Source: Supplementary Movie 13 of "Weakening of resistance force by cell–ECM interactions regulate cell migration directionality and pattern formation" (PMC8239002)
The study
The authors culture normal human bronchial epithelial (NHBE) cells in set shapes on a dish, usually under a layer of Matrigel, and ask how the surrounding matrix and physical changes made to it relate to collective cell movement. They also use patterned fibronectin, optical tweezers and simulations.

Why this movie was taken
NHBE cells were seeded in a circular patch on a glass-bottom dish and covered with half-diluted Matrigel containing 5 µm magnetic beads. A permanent magnet under the dish gathered the beads close to the cells. After the gel set, the magnet pushed the beads back and forth 10–20 times to disturb the gel locally, and most beads were then moved away before filming. Single panel, phase contrast, no fluorescent marker. The printed clock runs from 0:15 to 83:15, apparently hours:minutes. The bar is unlabelled; the matching figure gives 100 µm. The bead path is not marked, and the dark objects and dark patches are not labelled, so which of them are magnetic beads is unsure.

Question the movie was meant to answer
How does the cell patch change in shape and position over time when the gel next to it has been mechanically disturbed?

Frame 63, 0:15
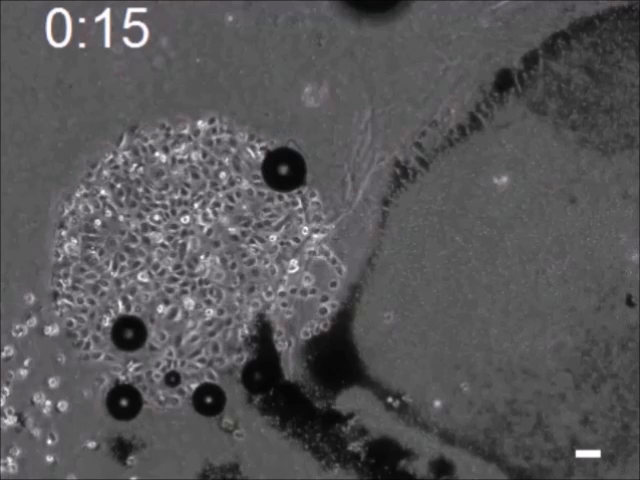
The tissue here is a patch of bronchial epithelial cells, a little over a millimetre across, attached to glass and capped by Matrigel, a basement-membrane gel rich in laminin and collagen IV. In general, such cells grip matrix through integrins, hold neighbours through cadherin junctions, and pull with actomyosin, so a sheet can move as a group when its edge cells gain traction and its neighbours follow. Gel structure should therefore influence where the sheet goes, and the experiment asks whether local mechanical disturbance alone biases that choice.

At 0:15 the patch is still close to its seeded disc: several hundred tightly packed, polygonal to short-spindle cells, with no protruding strands along the intact-gel side. The side facing the streaked gel differs. There the cells are rounder and sparser, strung around cell-free gaps, so they have probably been loosened or spread poorly, perhaps from the bead dragging, though uneven seeding could do the same. The streaks probably mark folded or aligned gel, and the granular dark masses beside them are plausibly leftover bead clusters. The large smooth spheres are far too big to be single 5 µm beads and are probably bubbles. Scattered rounded cells lie outside the patch. Migration cannot yet be judged from one frame.

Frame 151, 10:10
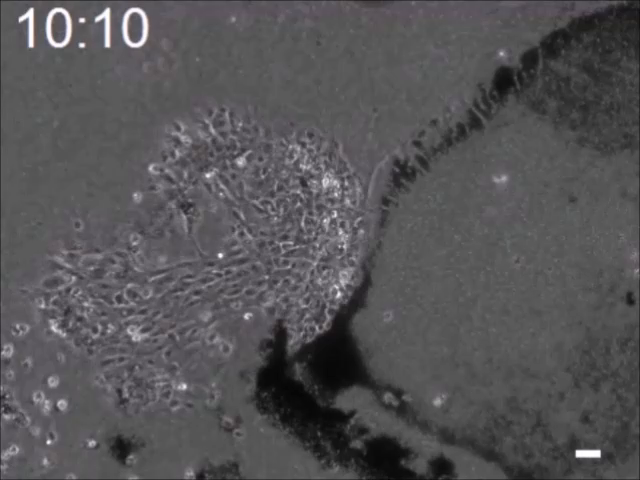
The sheet has broken its circular symmetry. Cells flow together toward the disturbed gel at roughly 13-15 µm/h, crowding there while the opposite flank empties. The margin facing the streaks has advanced by roughly 100-200 µm, closing the sparse gaps there into a dense, phase-bright front, and most of the gel folds ahead of it are no longer visible, probably pushed or pulled flat.

Gaps opened in the far flank by about 3:40, and that edge then caved in, leaving a trailing lobe near the scattered single cells. Spindle cells aligned between this lobe and the front suggest the tissue is under tension, with cadherin junctions transmitting actomyosin pull from cells still anchored at both ends.

Directed migration into softened or aligned gel would fit this, but so would sheet contraction and tearing from poorly adhesive glass, since the covered area also shrank. The forward movement of the disturbed-side edge argues against contraction alone. In another movie of this study, though, a disc of the same cells under undisturbed Matrigel also streamed to one side and hollowed out its opposite flank within about 18 h. The disturbed gel may therefore have set the direction, but polarizing does not require it. The smooth spheres shrank and vanished, confirming that they were bubbles.

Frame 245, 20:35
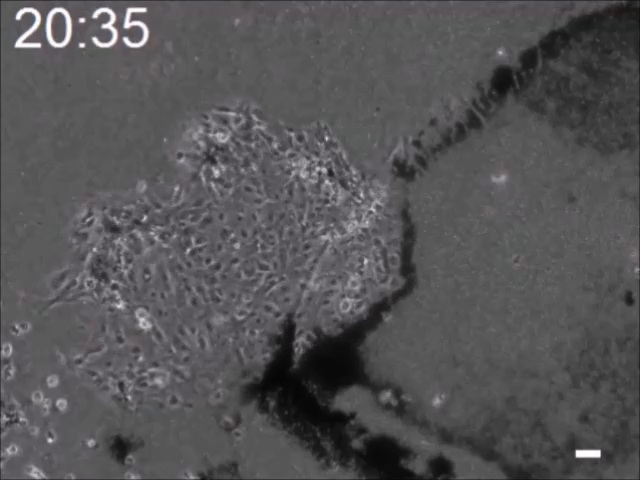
The sheet has reknit itself, and its push toward the disturbed gel has given way to a reversal. Cells spread back over the hollow in the rear flank and had largely refilled it by about 15:15. The stretched spindle cells there have become broader, more evenly spaced and less aligned, so tension along that bridge has probably relaxed as cells regained traction on the glass. This recovery weakens my earlier suggestion of tearing from poorly adhesive glass, since cells now hold the same ground.

The disturbed-side front advanced roughly another 100-200 µm, mostly before about 15:00, and the dark band ahead moved outward with it. Cells are probably displacing loose gel or bead material, though gel relaxation could contribute. Forward flow inside the sheet then died away by about 17:00. From about 18:00 the cells behind the front moved back toward the rear, reaching roughly 15-20 µm/h by 20:35, while the outermost edge stayed in place. The edge is therefore held, probably by its adhesions, while the tissue behind it turns around. A shared switch in cell polarity or recoil of the compressed front could drive this.

Scattered single cells stay round and nearly still, consistent with spreading that depends on neighbours, although poor viability could also explain them.

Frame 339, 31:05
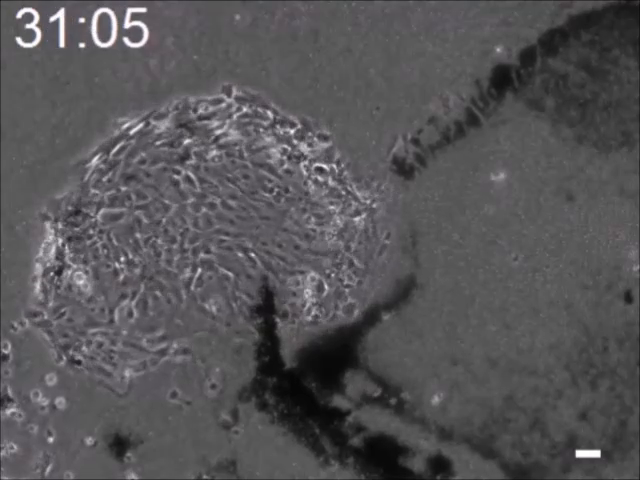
The sheet is streaming as one body away from the disturbed gel, back toward its former rear and the intact gel. Most cells share this direction, at roughly 15-20 µm/h early on and slowing later. A bright cell pair in the rear half travelled about 300 µm, and the dense bright cells behind the front were carried back by roughly 150-200 µm. Cells filled the notch in the rear flank by about 24:10, and that margin then bulged outward into a smooth arc. Edge cells there now lie elongated along the boundary, probably sharing a contractile actomyosin belt, although crowding against the gel could also align them.

The outermost disturbed-side edge stalled with little retreat, but a cell-free strip opened between it and the dark band beside the wedge, and the band itself faded. The tip of the dark wedge was carried over 100 µm into the tissue, in the direction of the flow. From about 26:00 the margin beside the wedge retreated, leaving a bay with a few stragglers.

Interior cells lie in curved files, yet the motion is a shared translation rather than a swirl. My earlier picture of sustained migration toward the disturbed gel needs correcting: so far the sheet has swung one way and then back.

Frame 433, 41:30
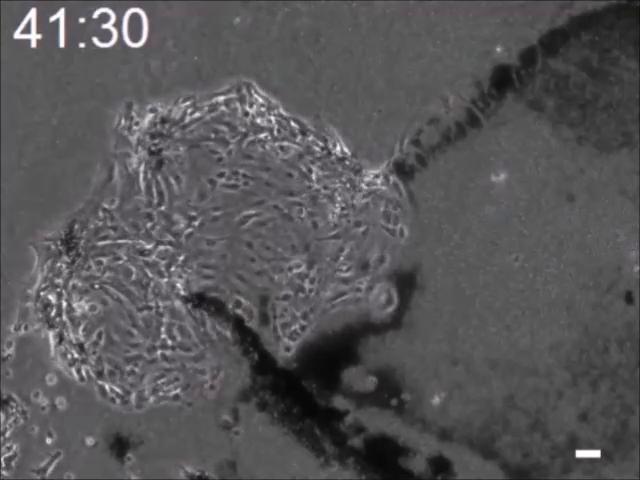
The sheet is turning around again, with its rear reversing while the tissue along the intact gel still flows backward. Two connected lobes result. The rear lobe spread until about 36:00, after which its cells streamed toward the wedge and disturbed side at roughly 25-35 µm/h. Tissue above the wedge kept drifting rearward at about 3-10 µm/h. These opposed streams form a broad circulation, and the rear lobe's cells curve in concentric files within it.

Dark, dense foci on the rear flank became hubs for elongated, radiating cells. From about 36:00 the margin between them caved in by roughly 100 µm into a taut arc, probably because actomyosin contraction gathers cells and matrix at each hub; dead cells or beads caught there could also darken them.

The rear lobe filled the bay beside the dark wedge. The wedge tip moved about 300 µm toward this lobe, bending sharply after 39:45, faster than the tissue around it and against the lobe's own flow. Passive drift therefore can't explain it; cells pulling on attached matrix, or release of stored gel tension, could.

Meanwhile, the disturbed-side front gained about 100 µm, and bright cells now abut the remaining fold chain. This corrects my picture of one swing out and back, though it does not prove sustained guidance.

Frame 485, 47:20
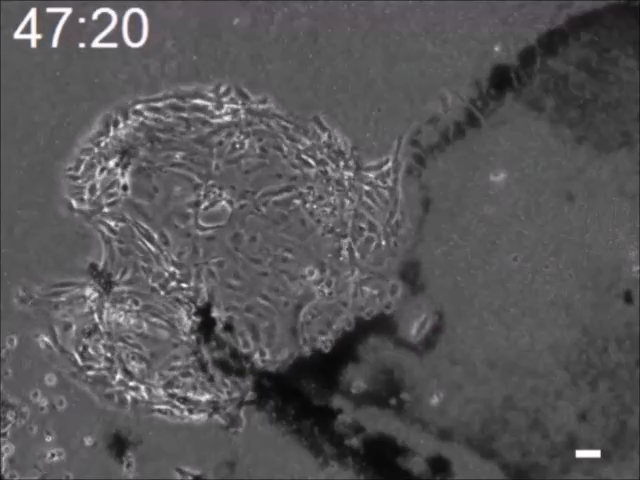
The rear lobe is now streaming inward toward the dark material while the upper lobe moves the opposite way, so the cleft between them deepens along a line of shear. Rear-lobe cells move at roughly 30-40 µm/h toward the wedge. The upper lobe crept about 200 µm rearward over the cleft as a thick, curved rim. From about 44:25 the rear lobe's outer margin drew in by roughly 150 µm, leaving a few thin cells or tails pointing outward, and its dark hub moved a similar distance inward. By 45:30 a bundle of elongated cells ran from the cleft toward the wedge tip, probably a load-bearing bridge in which actomyosin tension passes through cadherin junctions, although shear between the two streams could also align it.

The wedge tip reversed, shifting about 100 µm toward the disturbed gel along with the tissue around it, as cells infiltrated and thinned the dark material behind it. On the disturbed side, flow turned toward the dark mass after about 44:00. Cells filled the notch there and a rounded body was displaced outward, but the front near the folds gained little.

After 45:30 a smooth-rimmed space opened within the sheet, either a fluid-filled blister or a tension-opened hole.

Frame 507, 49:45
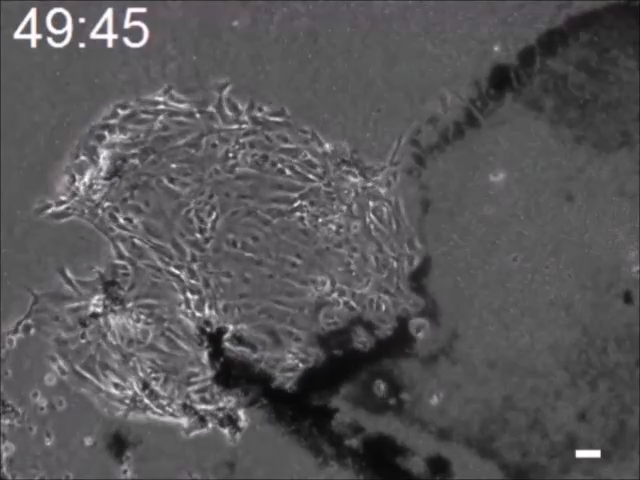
The sheet is now moving into the dark material as one body, rear and front together, at roughly 20-25 µm/h. The rear lobe travels in the same direction as the front, so the sheet is not simply stretching from a fixed rear anchor. The front beside the folds filled its notch and advanced roughly 100 µm into a convex arc, and the dark material at its edge is now a narrow band, probably compressed by the cells. Broad interior cells, previously in mixed orientations, now lie in near-parallel files running from the rear bridge to this front. Shared flow probably aligns them, although tension passing between bridge and front could do so too.

The smooth-rimmed space collapsed by about 48:10 into a compact knot of cells. Such quick sealing makes a lasting tear unlikely, but doesn't tell a drained blister from a closed hole.

The wedge tip moved another 100 µm or so toward the disturbed gel. Its mottled arm became dense again, so cells are probably raking this material together rather than thinning it, as I suggested.

At the rear, only the upper lobe resisted the drift: it drew out a pointed tip of about 100 µm above a tighter, deeper cleft, and its rim became ragged with protruding cells.

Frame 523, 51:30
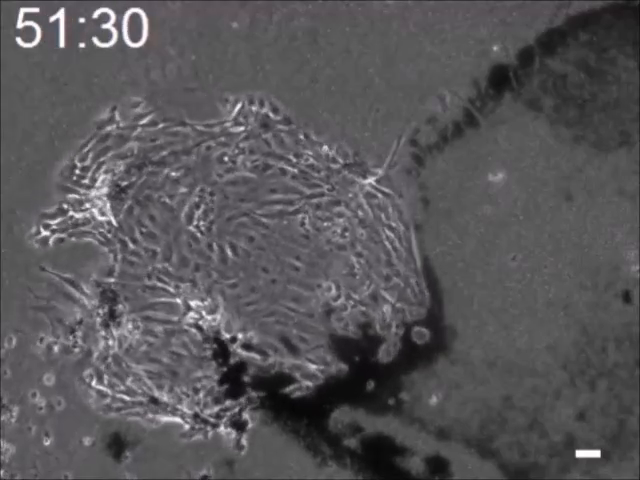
The sheet keeps moving as one body toward the dark material, at about 19 µm/h, and its margin along the intact gel gives way behind it. Near the dark material the front gained roughly 50-100 µm. Its edge cells drew out into a smooth, nearly straight border, probably under actomyosin tension along the edge, although pressing against resisting gel could align them too. The dark band ahead widened around the corner as the front moved, so cells are probably sweeping loose material outward rather than only compressing it, as I suggested, and a few cells now push into it.

From about 50:25 the convex upper margin broke, then caved in by about 100 µm into a taut arc between two protruding groups. The interior beneath it was moving away, so adhesions to glass or gel probably failed there as the margin was pulled after it. The upper lobe's pointed tip broadened into several prongs below a bright, radiating hub, while the lower rear lobe drew in about 100 µm.

The elongated bundle from cleft to wedge tip broke up into shorter, differently oriented cells, and interior files curved again, so that bridge was a temporary load path.

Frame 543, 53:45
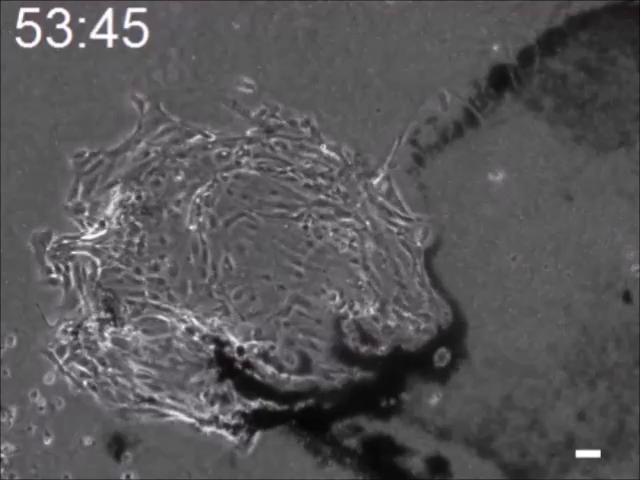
The sheet is closing its rear split while the rest of it keeps moving into the dark material. Upper-lobe cells turned down across the cleft, and lower-lobe cells reversed and spread about 100-150 µm outward, so the gap had largely closed by 53:05. The cleft was therefore not a lasting separation, and the lower lobe's earlier inward movement was temporary. Beside the dark focus, cells now lie stretched between the lobes, probably carrying tension through renewed junctions.

The front moved at roughly 25 µm/h and its corner gained roughly another 100 µm, displacing the dark band and the rounded body outward. Cells filled most of the pocket behind this corner, and the wedge arm became a smooth curved band along bright cells, probably because the sheet is pressing and raking loose material against it.

Along the intact gel, the margin retreated into taut arcs between pointed cells, leaving a few cells stranded, probably as adhesions failed locally. Interior files now curve around broad central cells. The interior itself mostly translates toward the dark material and shows little net rotation, so tension along the margins, or alignment left from the earlier circulation, more likely explains the curve.

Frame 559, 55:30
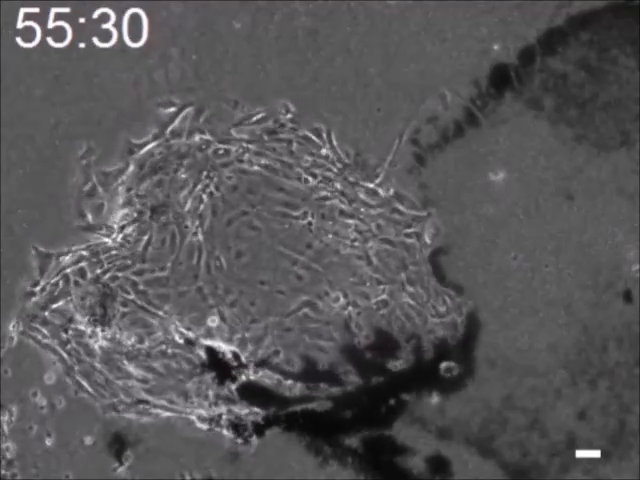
The two rear lobes have merged into one pointed lobe, which spreads outward as the neighbouring intact-gel margin gives way. The tip advanced about 130 µm, mostly after 54:50, and long cells now fan from it around the dark focus. They probably share tension through renewed junctions, supporting the earlier reading that the cleft was temporary. Above it, the margin withdrew by roughly 150–200 µm, leaving a group of stretched cells almost detached. Local adhesion failure and inward contraction would explain this, though those cells may simply have stopped following.

The disturbed-gel corner gained another 70–90 µm, but its smooth, aligned border became scalloped as cells broadened and the dark band thinned and broke. Edge tension there has probably dropped as cells pushed through the band.

Behind the corner, dark material fingers back among the cells, so my "smooth curved band" was short-lived. Bright cells now separate the wedge tip from its arm, probably by pulling the material apart, though it could have shifted over or under the sheet.

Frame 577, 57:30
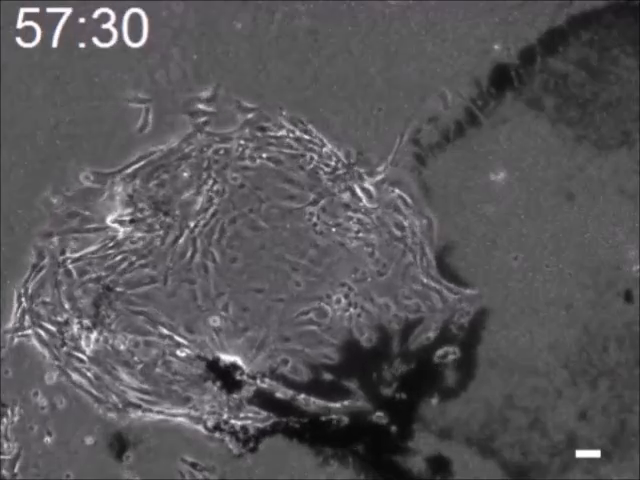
The sheet is tightening its margin while its cells work their way into the dark material. At the disturbed-gel corner, edge cells re-formed a smooth border of elongated cells by about 56:40 and drew out into a point that gained roughly 60 µm. The drop in edge tension I inferred there was therefore brief, although pressing against gel could also align these cells.

Behind the point, more bright cells have opened channels through the dark mass, and one bright strand beside the wedge lengthened. Cells are probably parting and raking this material as they enter it. The rounded body there became larger and irregular, so it is probably a spreading cell or cluster.

At the rear, the pointed lobe broadened into a rounded margin lined by long cells, and cells refilled much of the recess above it, close to the group I called almost detached. Farther along the intact-gel margin, two isolated cells appeared, rounded at 56:40 and elongated by 57:30. They were probably shed or newly divided, and their respreading weakens my idea that spreading requires neighbours.

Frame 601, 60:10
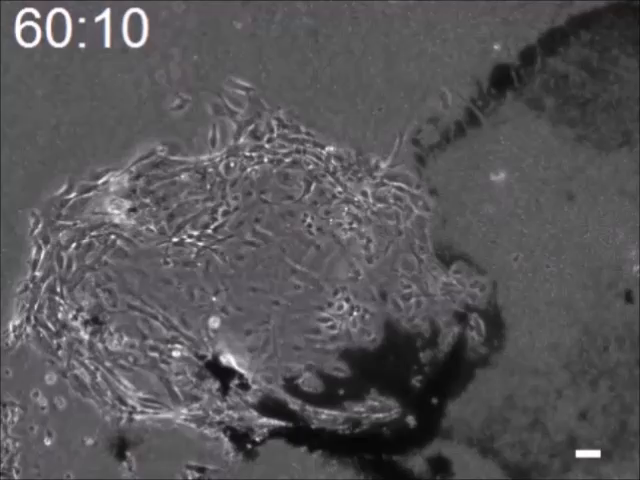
The sheet is shifting its push into the disturbed gel from a taut, pointed edge to a blunt cluster of cells. The corner's border stayed smooth and extended until about 58:25. Its elongated cells then shortened and broadened, and by 60:10 they formed a rounded knob pressing on the dark rim, which moved outward by roughly 60 µm. Edge tension there seems to build and drop repeatedly, probably as cells switch between pulling along the border and spreading forward.

Behind it, a bright strip of cells now partly separates the inner dark mass from the outer band, probably by prying the material apart. The irregular body travelled about 150 µm toward the corner and elongated, which supports a living cell or cluster, though it could be carried passively.

At the rear, cells closed the recess into a continuous arc by about 58:50. The hub's radiating cells then gave way to broad, flat ones, suggesting that its tension eased. Along the intact gel, the margin caved in beside a protruding group, so local retraction there continues.

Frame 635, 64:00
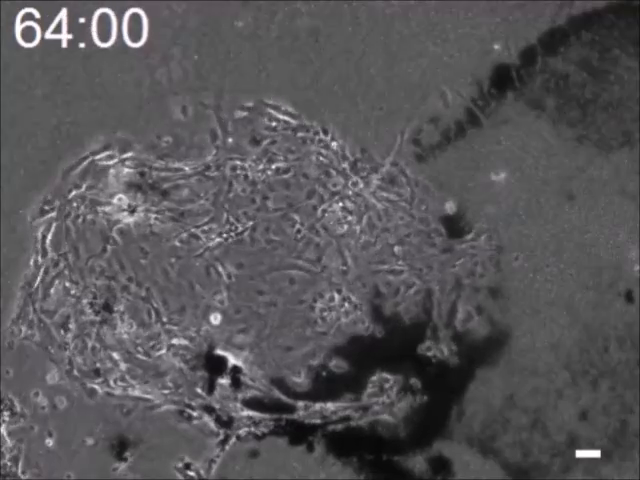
The sheet is broadening its hold on the disturbed gel, while the tissue behind begins to drift the other way, toward the intact gel. Rear cells lead this turn at roughly 13-20 µm/h. The lower rear margin drew in by about 80 µm in the same direction, and its long parallel cells became shorter and less aligned, so tension there has probably dropped. Along the intact gel, the pointed group retracted into a smooth arc, while the shoulder near the hub advanced by about 100 µm.

At the corner, the blunt cluster spread and joined the margin beside it, filling the intervening notch by roughly 100-150 µm. The dark rim there broke up, and part of it gathered into a compact lump that moved about 100 µm along the new margin, so cells are probably raking loose material aside as they spread.

Behind the corner, cells entered the dark mass as two elongated columns from about 62:55, and the strand beside the wedge grew a rounded cluster at its tip. The columns ended in a similar cluster by 64:00, which suggests that cells bunch up where the material resists them, though local cell death could also round them.

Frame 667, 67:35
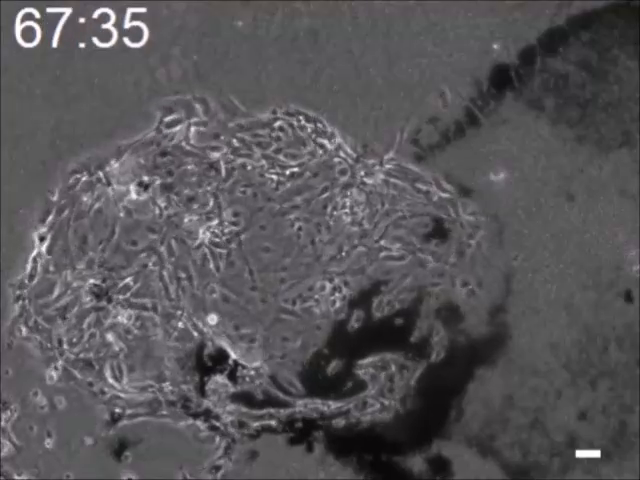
The sheet is drifting toward the intact gel as a body, at roughly 11 µm/h, and repairing that margin while it surrounds loose material on the disturbed side. Along the intact gel, cells from both flanks bridged the deep recess by about 66:55 and filled it by roughly 200 µm, helped by this flow from behind. Retraction there was therefore reversible, and advance in this interval was not confined to the disturbed gel. At the rear, cells radiate more clearly from the lower dark focus, suggesting renewed local tension.

The compact lump lay at the disturbed-side edge until about 65:45, faded as cells closed around it, and by 67:35 sat dark and distinct inside the tissue behind a smooth border of elongated cells. My "raking aside" reading therefore holds only partly: cells also pass around such material, probably under or over it, and then regather it.

Beside the wedge, the two columns joined the rounded cluster by about 65:45, cutting the inner dark mass off from the outer band. Single cells now sit within this island, probably burrowing in and loosening it.

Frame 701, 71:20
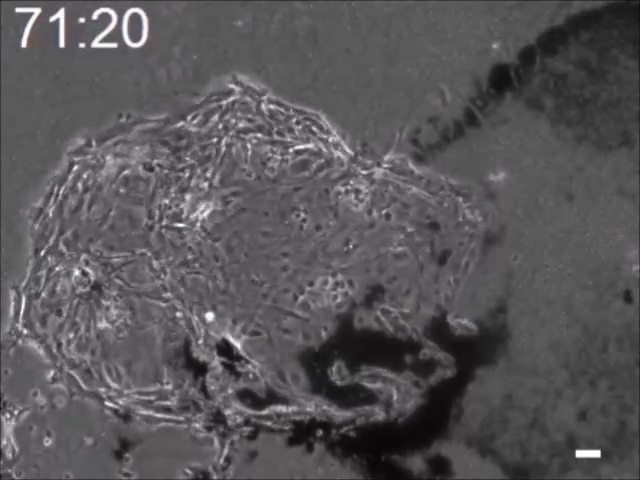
The sheet is still moving as a body toward the intact gel, at about 10 µm/h, and gathers this flow into a new outgrowth there while its disturbed-side edge makes little net progress. Cells from two neighbouring bumps closed the gap between them by about 69:35, then packed into a pointed peak roughly 80 µm beyond the previous margin. Their alignment toward the tip suggests coordinated traction, though crowding by the flow from behind could also stack them. This strengthens the case that advance isn't confined to the disturbed gel.

The disturbed-side margin instead became a taut line of elongated cells, probably under actomyosin tension. The engulfed lump rounded up and moved inward until about 70:00, then broke into fragments, so its regathering was brief.

Within the dark island, cells lined up beneath the wedge tip and narrowed its connection. After about 70:40 the dividing column gave way to an oblique chain of cells, so that partition is being continually rebuilt.

At the rear, the upper dark focus faded, while cells still radiate from the lower one. Long cells now line the lower margin again, suggesting that tension there has returned.

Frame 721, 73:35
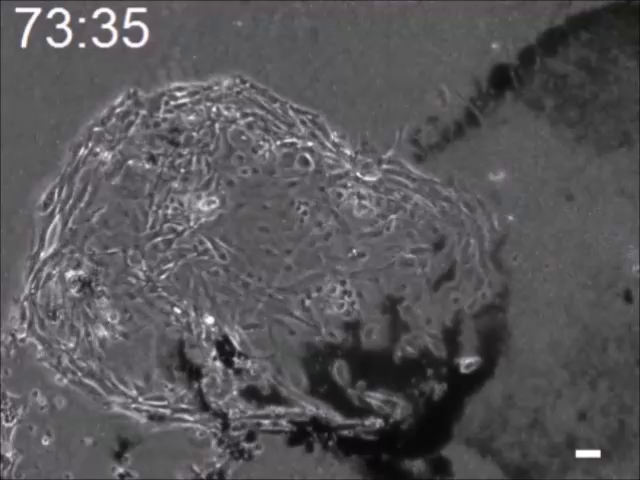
The sheet is turning its pointed pushes into broad advance along both the intact and disturbed gel. Beside the peak on the intact side, cells filled the shoulder by roughly 100 µm, mostly after 72:40, while the tip itself gained little. Long cells now run along this rounded margin, probably sharing actomyosin tension, although crowding could align them too.

On the disturbed side, the taut line bowed outward by roughly 100-150 µm and squeezed the dark rim ahead of it, so the tension I inferred there did not hold the sheet back for long. Behind it, a bright cell or small cluster moved about 150 µm into the dark mass, leaving a cleared lane that neighbouring tissue now borders. It is probably ploughing material aside, possibly pushed from behind.

By 72:25 the oblique chain had broken into small rounded bodies and the dark island had rejoined the outer band. The partition was therefore not rebuilt this time, perhaps because its cells lost adhesion, died or were covered by shifting material.

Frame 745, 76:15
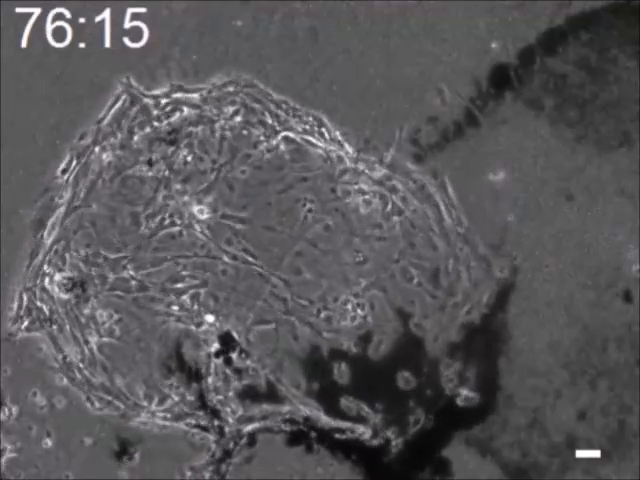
The sheet is tightening between a few anchored points, while its cells keep working into the dark material with little outward gain. Along the intact gel the rounded shoulder straightened into a taut edge, drawn between a sharper peak and an extended tip of the rear lobe. From about 74:55, interior cells lined up in long files from the rear focus and the hub toward the disturbed side, probably carrying actomyosin tension across the sheet, though flow could align them too. Just above the disturbed-side corner, the bowed margin flattened inward by roughly 100 µm, so its earlier advance was partly reversed.

At the dark mass, a cell or small cluster left the tissue edge by 74:25 and drifted about 100 µm inward. The bright body moved about 130 µm deeper, but dark material refilled its lane, so the ploughed path did not last. A chain of small bodies re-formed beneath it, then broke up after 75:20. The partition I said was not rebuilt therefore did return, briefly.

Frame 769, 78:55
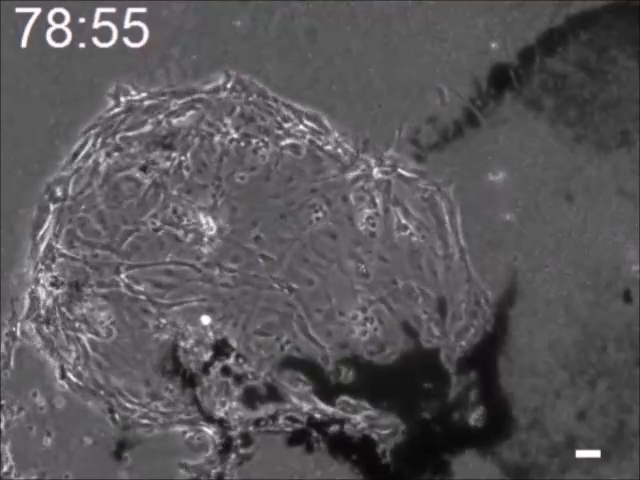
The sheet has turned around once more and drifts away from the intact gel toward the dark material, at roughly 12 µm/h, while it lets go of its rear tip. That tip held until about 78:00, then drew in by roughly 70 µm, leaving thin cell tails. The taut edge above it bulged outward as its sharp peak blunted and another formed farther along, probably because local adhesion loss relaxed that edge.

At the notch by the folds, cells built a bright focus with radiating neighbours from about 77:05, probably a new actomyosin hub. The disturbed-side margin straightened below it and lost roughly 70 µm at its corner, so the drift does not yet move that edge forward. The oblique interior file from the old hub broke up while files from the rear focus persisted, so load paths are shifting again.

In the dark mass, one rounded body shrank and the outer cluster fragmented by 77:35, through death or covering by loose material. Tissue then extended a thin strand toward the fragments, beginning to rebuild the partition.

